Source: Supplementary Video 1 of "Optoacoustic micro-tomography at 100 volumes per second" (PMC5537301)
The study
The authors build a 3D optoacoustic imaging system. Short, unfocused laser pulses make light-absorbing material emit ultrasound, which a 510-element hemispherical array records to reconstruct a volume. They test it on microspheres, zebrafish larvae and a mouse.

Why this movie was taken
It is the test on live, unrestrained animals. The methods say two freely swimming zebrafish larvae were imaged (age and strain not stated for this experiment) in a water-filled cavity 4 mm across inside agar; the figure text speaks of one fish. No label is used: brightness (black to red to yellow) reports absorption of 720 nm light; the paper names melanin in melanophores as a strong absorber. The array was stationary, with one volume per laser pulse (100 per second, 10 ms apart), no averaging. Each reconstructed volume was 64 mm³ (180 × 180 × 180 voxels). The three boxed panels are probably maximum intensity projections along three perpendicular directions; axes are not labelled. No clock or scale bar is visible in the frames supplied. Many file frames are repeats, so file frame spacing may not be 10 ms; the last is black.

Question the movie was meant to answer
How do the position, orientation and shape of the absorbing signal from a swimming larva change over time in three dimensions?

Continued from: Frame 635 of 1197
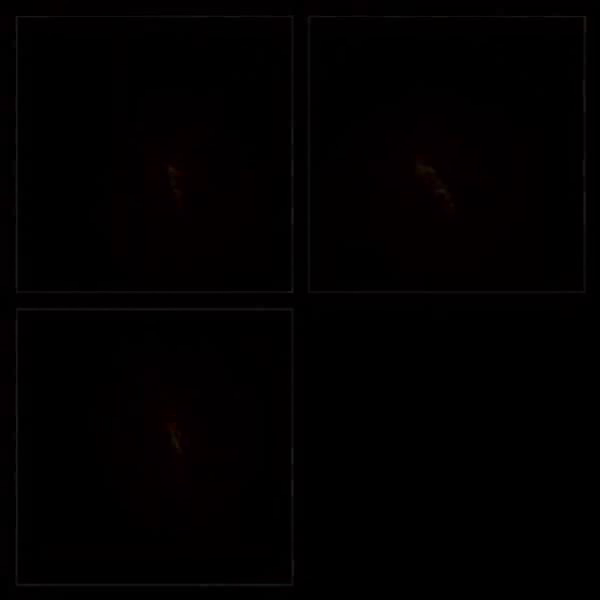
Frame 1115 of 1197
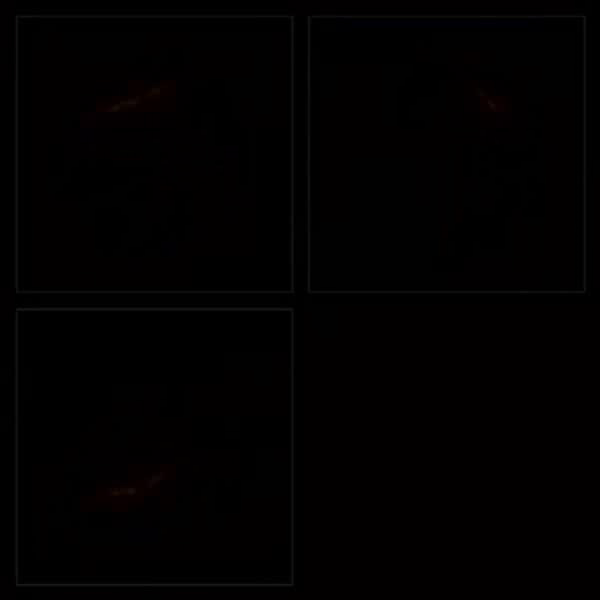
The larva passes through seven more sequences, separated by full fades, that alternate holding, beating and turning. In the first it keeps one place to within 0.1 mm with only faint flexing, a near-rest. In the second it turns and the paired points lead it about 1.7 mm, if each panel spans 4 mm, in steps of about half a millimetre; it then lies nearly straight and still. In the third its trunk bows deeply from side to side with little travel, as strong alternating left-right contraction would produce.

In the fourth it uncurls at the volume's edge and holds a straight pose for many volumes. This is the clearest rest, probably with left and right muscle equally relaxed, before it curls into a new heading. The fifth repeats the pattern of curl, straight hold and turn. In the sixth, curls and intense points cross the chamber and return; a stretch of identical frames there is a repeated image, not a rest.

In the seventh the trunk flexes in place, then closes into a C about 1 mm across, with paired points at one end, and leaves. Strong one-sided contraction would explain that, as in a startle.

After a last black gap the body fades in again as one dim, tilted line about 1 mm long in all three projections. This pose opens a new sequence, so its heading was not seen to arise.

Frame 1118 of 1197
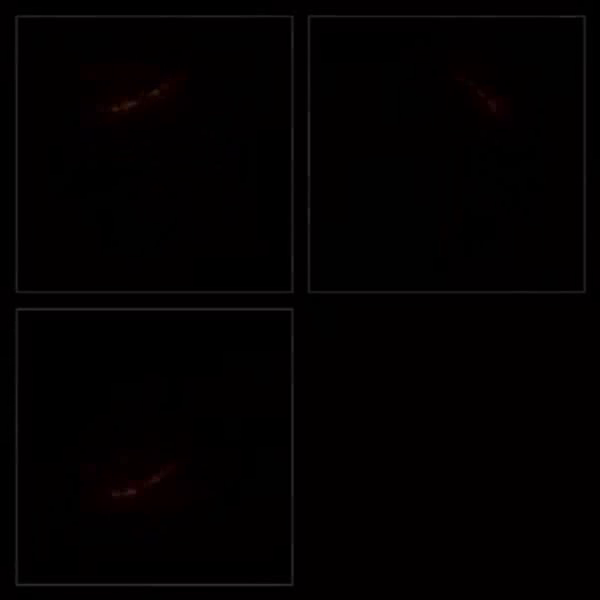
The larva does not visibly swim, bend or roll over these few file frames. Its pigmented body keeps the same place and tilt in all three projections, as expected in a rest or a hold between movements, though the frames may be repeats of one or a few volumes. The signal and the panel borders brighten together, so the sequence is fading in and melanin absorption has not risen.

The brighter view resolves the single line into a row of about four absorbing points with a gap near the middle, so this part of the pigment is probably separate melanophores or small clusters along one stripe. A weak extension continues beyond one end, bringing the visible body to about 1.3 mm if each panel spans 4 mm. The slight curve persists in one projection while another stays straighter, favouring a gently flexed trunk held by mild one-sided muscle tone. Uneven cluster spacing remains possible. Without a clear paired end, heading is still unknown.

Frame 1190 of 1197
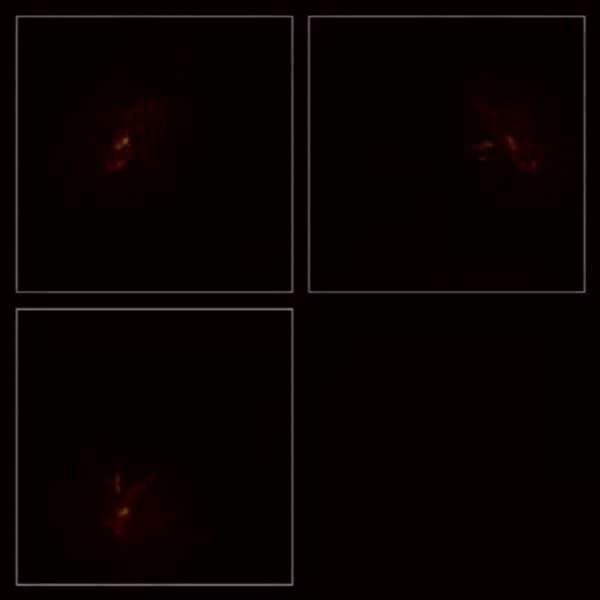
The larva beats its trunk from side to side, turns with one strong bend and moves slowly, probably head-first. It first bows strongly, reversing the earlier slight curve, then alternately straightens and bows again over a few displayed volumes per swing. Alternating left-right trunk contraction would explain this. The body hardly travels during the beating.

One much deeper bow then follows, and within a few volumes the trunk is straight on a heading swung by some 30–35° in two projections. A stronger contraction on one side probably produced the turn. The borders stay at full strength through these poses, so the turn is real. Afterwards the larva holds the new heading with only slight flexing.

After the turn, the lower end splits into two points about 0.2 mm apart, matching earlier pairs and probably settling the heading left open before. The body shifts roughly 0.6 mm toward that end over the whole stretch, if each panel spans 4 mm.

As the view dims, a short separate absorbing cluster appears about 0.4 mm beside the body, matched in two projections. It could be a folded tail, a pectoral-side or head cluster, or the second larva; weak signal and the closing fade leave this open.

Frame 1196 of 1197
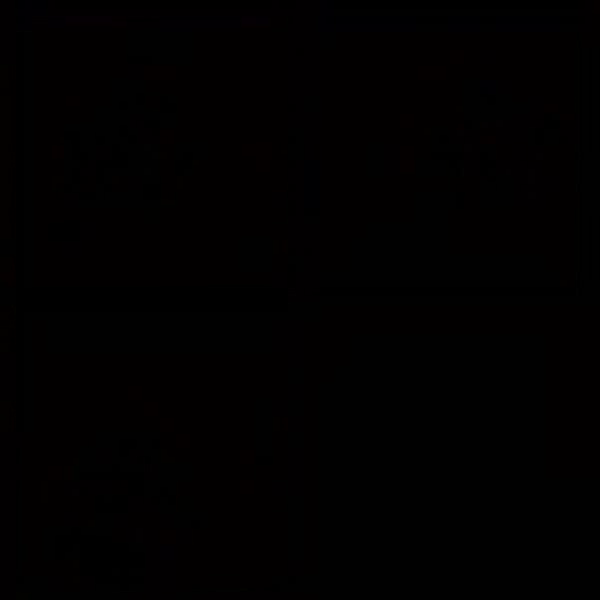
The larva probably straightens out of its strong bend, rolls or turns, and then holds a gentle curve as the movie ends. The body first becomes a nearly straight, tilted row of absorbing points about 1.3 mm long in one projection, if each panel spans 4 mm. The other two show scattered points about 0.4 mm across, as expected if a roll turns several melanophore rows into view. Its centre lies roughly half a millimetre away in depth, so relaxation of the contracted trunk side may have come with a small displacement.

The pigment next reads as a thinner, steeper, slightly bowed line, only about 0.8 mm long in 3D, perhaps because overlapping rows and weak ends no longer show. That pose stays put until black. The borders fade too, so melanin absorption was not lost.

The separate cluster is gone once the body straightens near that place, which favours a folded part of the same larva over a second animal, although a blend of successive poses is possible.

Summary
The system is an unrestrained zebrafish larva seen through its own pigment. Melanin, mainly in melanophores, absorbs each light pulse and emits ultrasound, while trunk muscle is almost invisible and its action must be inferred from pigment movement. The movie has no clock. Each volume is held for about two and a half file frames, so rates below assume that displayed volumes are consecutive, 10 ms apart.

The pigmented trunk first flexed in place, closed into a U and ring and left (17–59). It then beat rhythmically without travelling (59–137) and made a fast, turning run to the volume's edge (146–200). Paired absorbing points led a slowing glide that ended in a sharp turn (212–260). Further turns and beating in place followed (272–404), then two dashes of about 2 mm (416–530), a run along the wall with an S-shaped trunk (542–581), and a reversal, glide and tight C (593–635). Seven more sequences alternated near-rest, beating, runs and a startle-like C (635–1115). The last showed beating, one strong turning bend and straightening (1118–1196). Alternating left-right muscle contraction probably drove the rhythmic bends. Full fades to black separate the sequences, so jumps across them are not evidence of swimming; within a sequence the poses are continuous.

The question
The movie answers this largely, within each sequence. Position changed in three dimensions: projections sharing an axis agreed on runs of about 2–2.6 mm (146–200, 416–530, 542–581), if panels span 4 mm, and about 1.3 mm during a glide (212–260). Steps of about 0.5–1 mm per volume suggest bursts of some 50–100 mm/s, and the glide slowed from about 15 mm/s to near rest. Orientation swung by roughly 50° without much travel (332–404) and by 30–35° in the late turn (1118–1190). Shape alternated among straight, bowed, U, S, C and ring forms. The in-place rhythm was about 33 Hz (59–137) and 30 Hz (332–404), near the 24–30 Hz of slow swimming (PMC8921517), though three samples per cycle could alias a faster beat. A continuous path across the fades is not recoverable. Weakly pigmented parts drop out, so the signal's shape is not the whole body's shape. Identity across sequences is also uncertain.

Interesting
1. A pair of absorbing points keeps a three-dimensional spacing of about 0.2 mm and recurs at the end that usually leads (212, 260, 416–530, 581, 635, 1190). Its constancy suggests a rigid head landmark made of melanophore clusters, or less likely the eyes. I am fairly confident that it marks the head side, but unsure of the tissue. Simultaneous brightfield imaging, or *nacre* mutants, which lack melanophores but keep pigmented eyes, would test this.

2. Parallel pigment rows separate when the trunk looks straight and merge where its bending shows (137, 320, 404). They are probably dorsal and ventral stripes, so pigment alone might report roll and bending. Confidence is moderate, because reconstruction can create streaks. Fitting a stripe model against a side camera would test it.

3. The larva can beat at a swimming rhythm without moving: its centre stayed within about 0.1 mm for roughly ten beats (59–137) and again later (332–404), while dashes covered 2 mm in a few volumes (416–530). The chamber is about as wide as a larva is long, so wall contact may block slow swims; balancing fin strokes or weak beats are alternatives. Confidence is low on the cause. High-speed video in a larger chamber could separate these.

